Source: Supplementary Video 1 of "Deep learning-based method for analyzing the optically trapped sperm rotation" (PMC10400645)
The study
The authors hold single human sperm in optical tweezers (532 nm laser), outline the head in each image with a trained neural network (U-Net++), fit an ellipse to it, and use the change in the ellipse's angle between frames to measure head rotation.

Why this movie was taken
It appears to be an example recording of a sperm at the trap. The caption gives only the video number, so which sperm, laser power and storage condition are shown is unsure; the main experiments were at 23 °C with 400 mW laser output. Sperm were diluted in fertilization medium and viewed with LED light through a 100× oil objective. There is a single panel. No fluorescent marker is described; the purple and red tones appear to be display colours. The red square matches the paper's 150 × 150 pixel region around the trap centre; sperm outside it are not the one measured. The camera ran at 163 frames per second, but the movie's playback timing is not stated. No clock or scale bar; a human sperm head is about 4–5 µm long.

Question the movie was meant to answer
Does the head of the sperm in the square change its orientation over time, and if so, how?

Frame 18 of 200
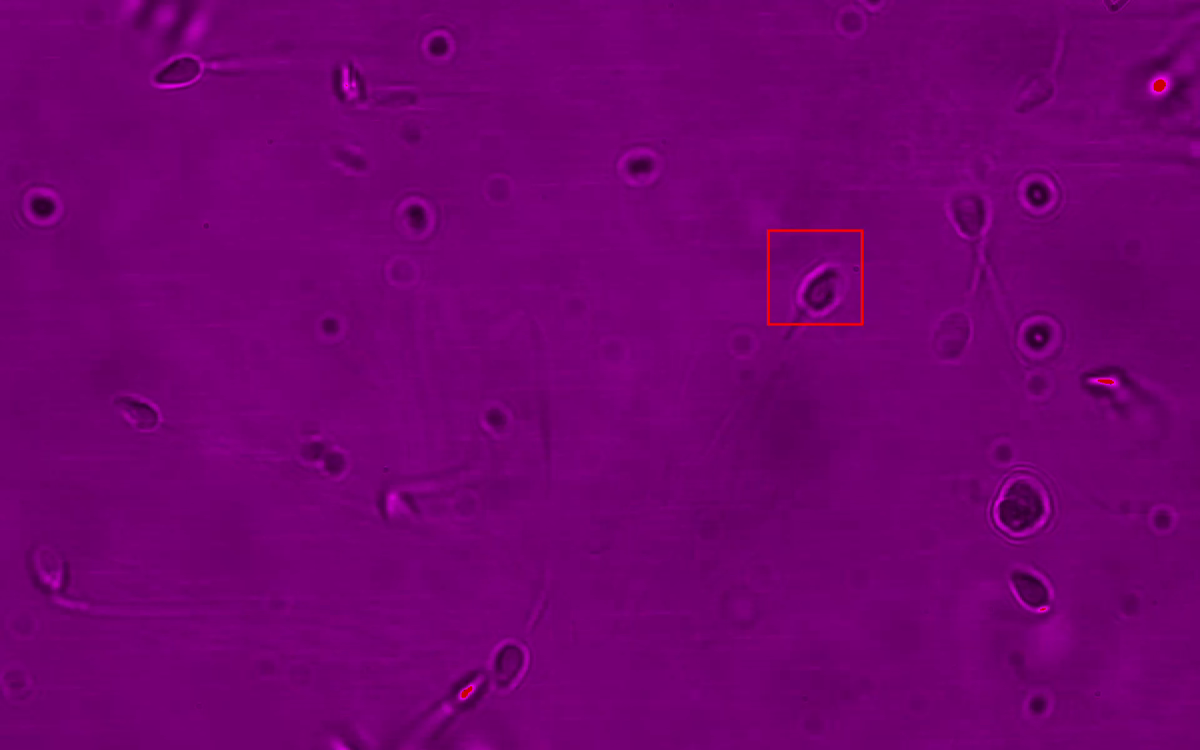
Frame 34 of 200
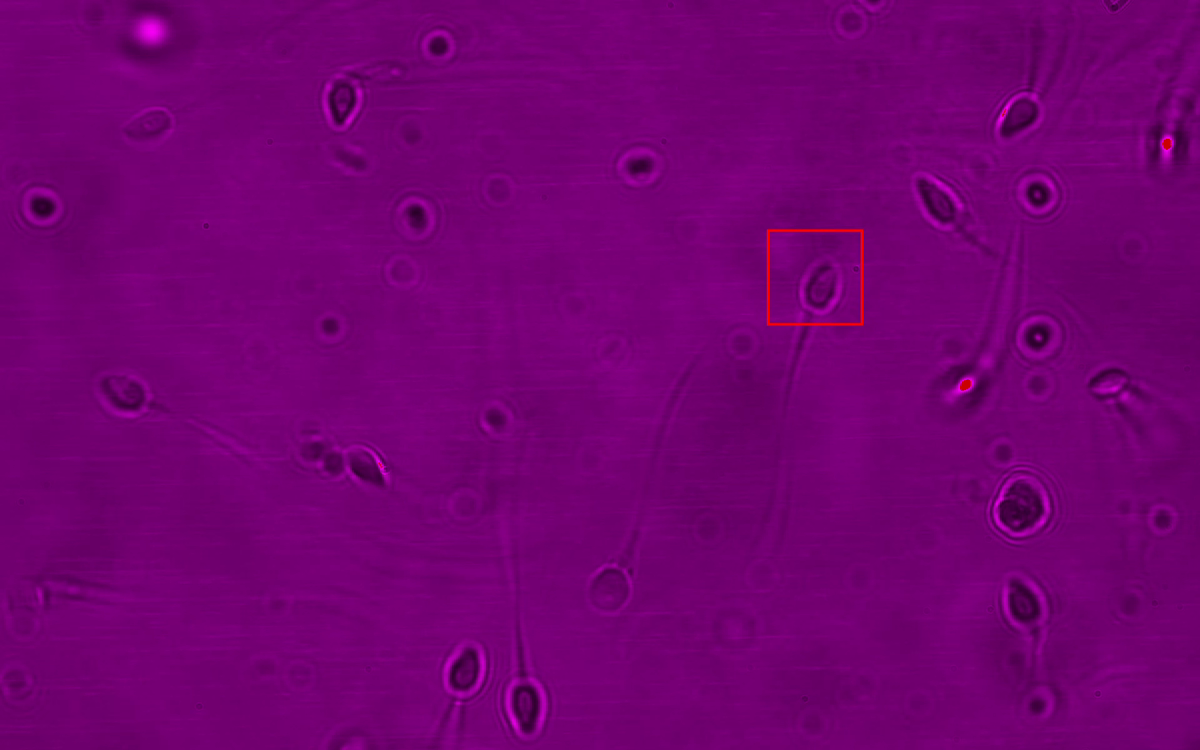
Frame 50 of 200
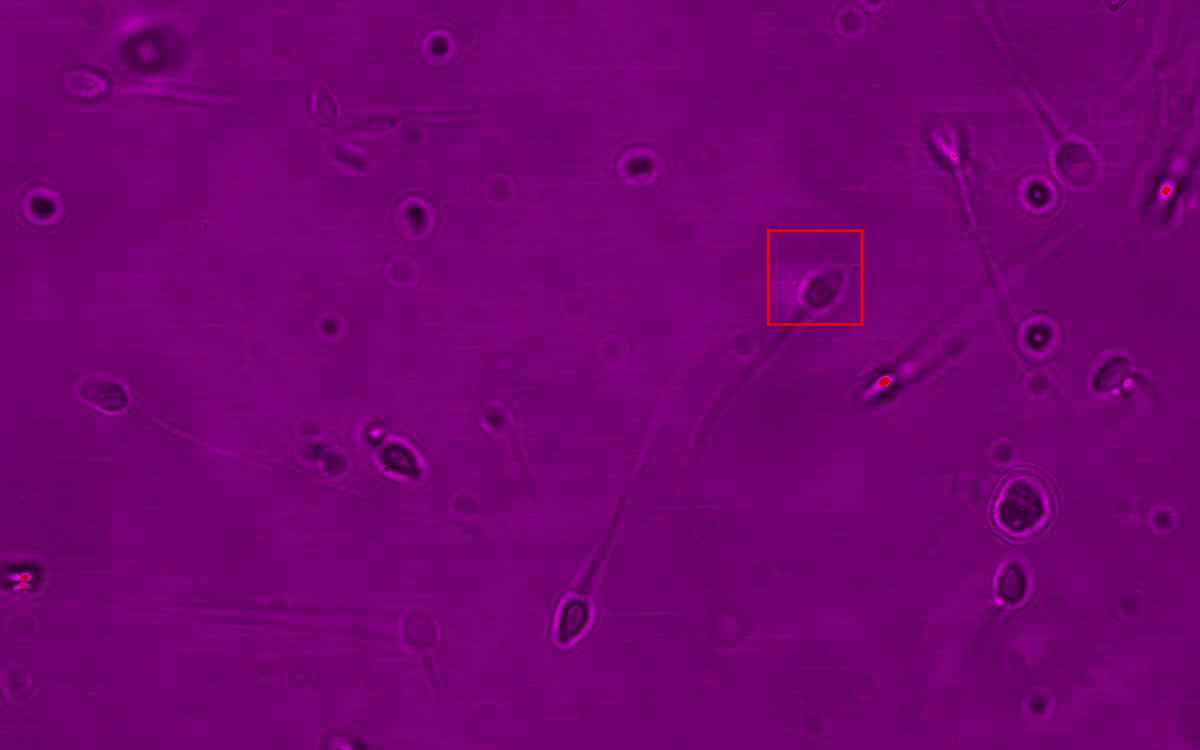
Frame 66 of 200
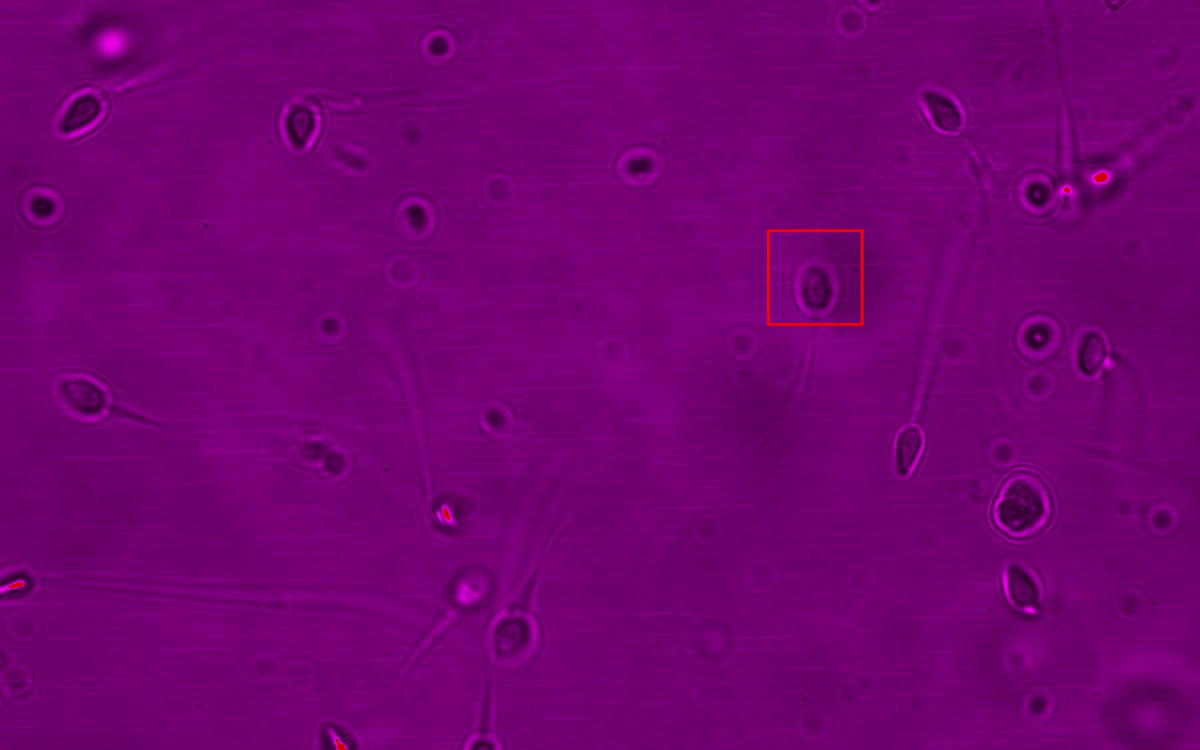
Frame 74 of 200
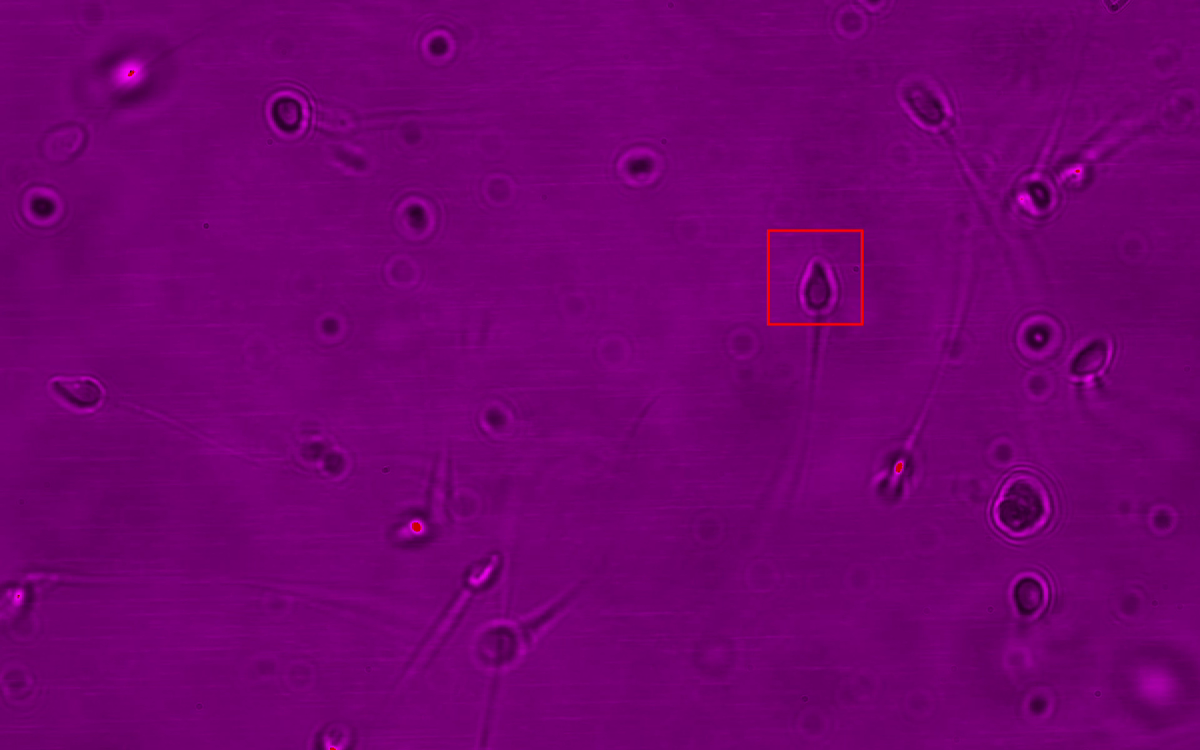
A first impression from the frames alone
The sperm that stays beneath the granular cell seems to revolve in one sense through every heading, not merely pivot. Seen: where the tail or neck can be made out, its direction (as a clock position) moves on clockwise: about 5-6 at 18-34, 7 at 50, 12 at 63, then 5, 6, 7, 8 and 9 at 66, 74, 82, 90 and 98. After that it is right or lower right at 106-122, left at 130-146, lower right at 154-162, lower left at 170 and upper left at 178. The head hardly travels. The notes recorded only local pivoting. Read this way, the cell makes about one clockwise turn per 40-48 frames, whereas the trapped cell rocks with no net turn. Inference: a loosely stuck head or tight circling would give a persistent revolution; the trap or its polarisation may suppress the same drift in the boxed cell. Caveats: in several views (12, 63, 106, 186) the neck end is uncertain, and steps near half a turn have ambiguous direction.

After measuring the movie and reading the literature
Anchored sperm keeps swinging round one way
One untrapped human sperm that stays in place beneath a round cell mostly swings its tail clockwise from picture to picture, but there are too few distinct pictures to tell full turns from a slow clockwise swing with a quick return.

The deciding test cannot be run: the file holds only 26 distinct views, each shown for about eight frames, so nothing shows how the cell crosses the half-turn steps. What follows concerns one cell in one movie.

Beneath the granular cell, outside the trap, a sperm stays put while its tail beats. The first reader proposed that it revolves clockwise through every heading. A clockwise bias holds; a complete circle is not demonstrated.

The head centre stays within about 25 by 27 pixels, less than a head length, and debris shows no stage drift. I first marked the neck knowing the order: all 16 steps of 120 degrees or less went clockwise. I then marked crops that were shuffled, randomly rotated and mirrored. Directions agreed within 26 degrees in 23 of 24 views, but the bias weakened to 12 of 15 small steps, with three contrary. Shuffling the order gives that in 0.2% of trials; a sign test gives p 0.035. Simulated even back-and-forth swings rarely reach it (0.8-2%). The head centre shifts toward the blind-marked neck side, which supports the polarity calls. The authors' printed angles for the trapped cell rise 13 times and fall 12.

Against full turns: no view shows the upper-right sector, and each cycle closes with one jump, often near a half turn. A slow clockwise sweep with a quick return predicts about 0.82 clockwise small steps, close to the blind 0.80; steady turning predicts 0.99. I put full revolution at about even odds.

Timing adds a second limit. Fig. 2c places views 1, 2, 4 and 7 at 0, 100, 200 and 300 ms, about 49 ms per view. Free-cell speed agrees, 52 against an implausible 414 micrometres per second. At about 20 pictures per second, the apparent four turns per second could be an alias, even of the opposite sense. The S0 staircase in Fig. 3a suggests held frames also entered the paper's traces; that is inference.

The simplest account, untested here, is a sperm lightly anchored near the head tip and turned by its own tail. Human sperm tethered by the head are known to revolve, and loosely attached mouse sperm spin. A role for the trap is untested: the paper argues that trap torque slows rotation, yet trapped sperm elsewhere rotate or roll persistently. The source paper's text, four figures and legends do not treat this cell.

I rate it an ordinary, undersampled observation. Original frames, if truly distinct, would settle it.

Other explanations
1. Asymmetric back-and-forth swing (slow clockwise, quick return). For: the upper-right sector is never seen, returns are single near-half-turn steps, and the blind fraction 0.80 matches the sawtooth simulation (0.82). Against: open marking 16:0, which only 2% of sawtooth runs approach (no contrary step and at least 10 clockwise). About 0.4.
2. Symmetric swing. Against: 0.8-2% of simulated swings reach the blind fraction. About 0.05.
3. Stroboscopic aliasing, which can coexist with any of these: at about 20 views/s, 16 turns/s anticlockwise would look like 4.3 clockwise. PMC5680276 gives a beat of about 20 Hz. Nothing in the movie excludes it. About 0.3.
4. Neck and tip confused. For: views 1, 42, 162, 186 and 194 are unclear. Against: blind agreement in 23 of 24 and the centroid shift. About 0.1.
5. Tight free circling. Against: the head centre moves less than a head length. About 0.05.
6. The trap or its polarisation suppresses the same drift in the boxed cell. Untested here. For: the source paper says, by inference, that trap torque slows rotation. Against generality: trapped sperm rotate or roll persistently in PMC3926395 and PMC9790903.

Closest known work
Nearest: PMC5680276 (passages opened). Human sperm tethered by the head revolve around the tethering point; the example turns clockwise, 0-0.5 Hz, beat about 20 Hz, rolling prevented. Same: revolution about an anchored head. Differs: the apparent rate here is about ten times faster but may be aliased, and the head profile changes between views. Left as new: only a possible faster, tilted case in one undersampled cell.

PMC4354980 (passages opened): loosely attached mouse sperm spin about the attachment site, the sense set by which side of the head faces up. Differs: mouse, attached at the base of the head.
PMC9790903 (passages opened): trapped human sperm roll at about 5-9 Hz, about 2 Hz at one trap height where cells paused or stuck. Differs: trapped, about the long axis. It cites Schiffer 2020 (4-8 Hz), which I did not open.
PMC3926395 (passages opened): trapped human sperm rotate either way; speaks against general suppression by a trap.
PMC10729817 (passages opened): free human sperm have a conserved direction of head rotation. Differs: free, about the long axis.

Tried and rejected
Automatic polarity from skew of the dark head gave inconsistent ends (tapered end 338 deg at view 34 fits the visible tail, 187 at view 74 does not), so polarity was marked by eye and then blind. My open marking (16:0) did not fully survive blinding (12:3). Adding 20-30 deg of random error to the open marks lowers the clockwise fraction to 0.81-0.73, and at 30 deg the lower 5% of net turn reaches -17 deg. The blind marker (me) had already seen the frames, so residual recognition is possible. Stage drift excluded. The shared spectral peak at 0.184 cycles per view in this and the trapped cell was not read as coupling: resolution about 0.04, both possibly aliased. Automatic tracking of free cells was used only for net displacement; its path lengths were not relied on. Other cells were viewed but their turning was not measured.

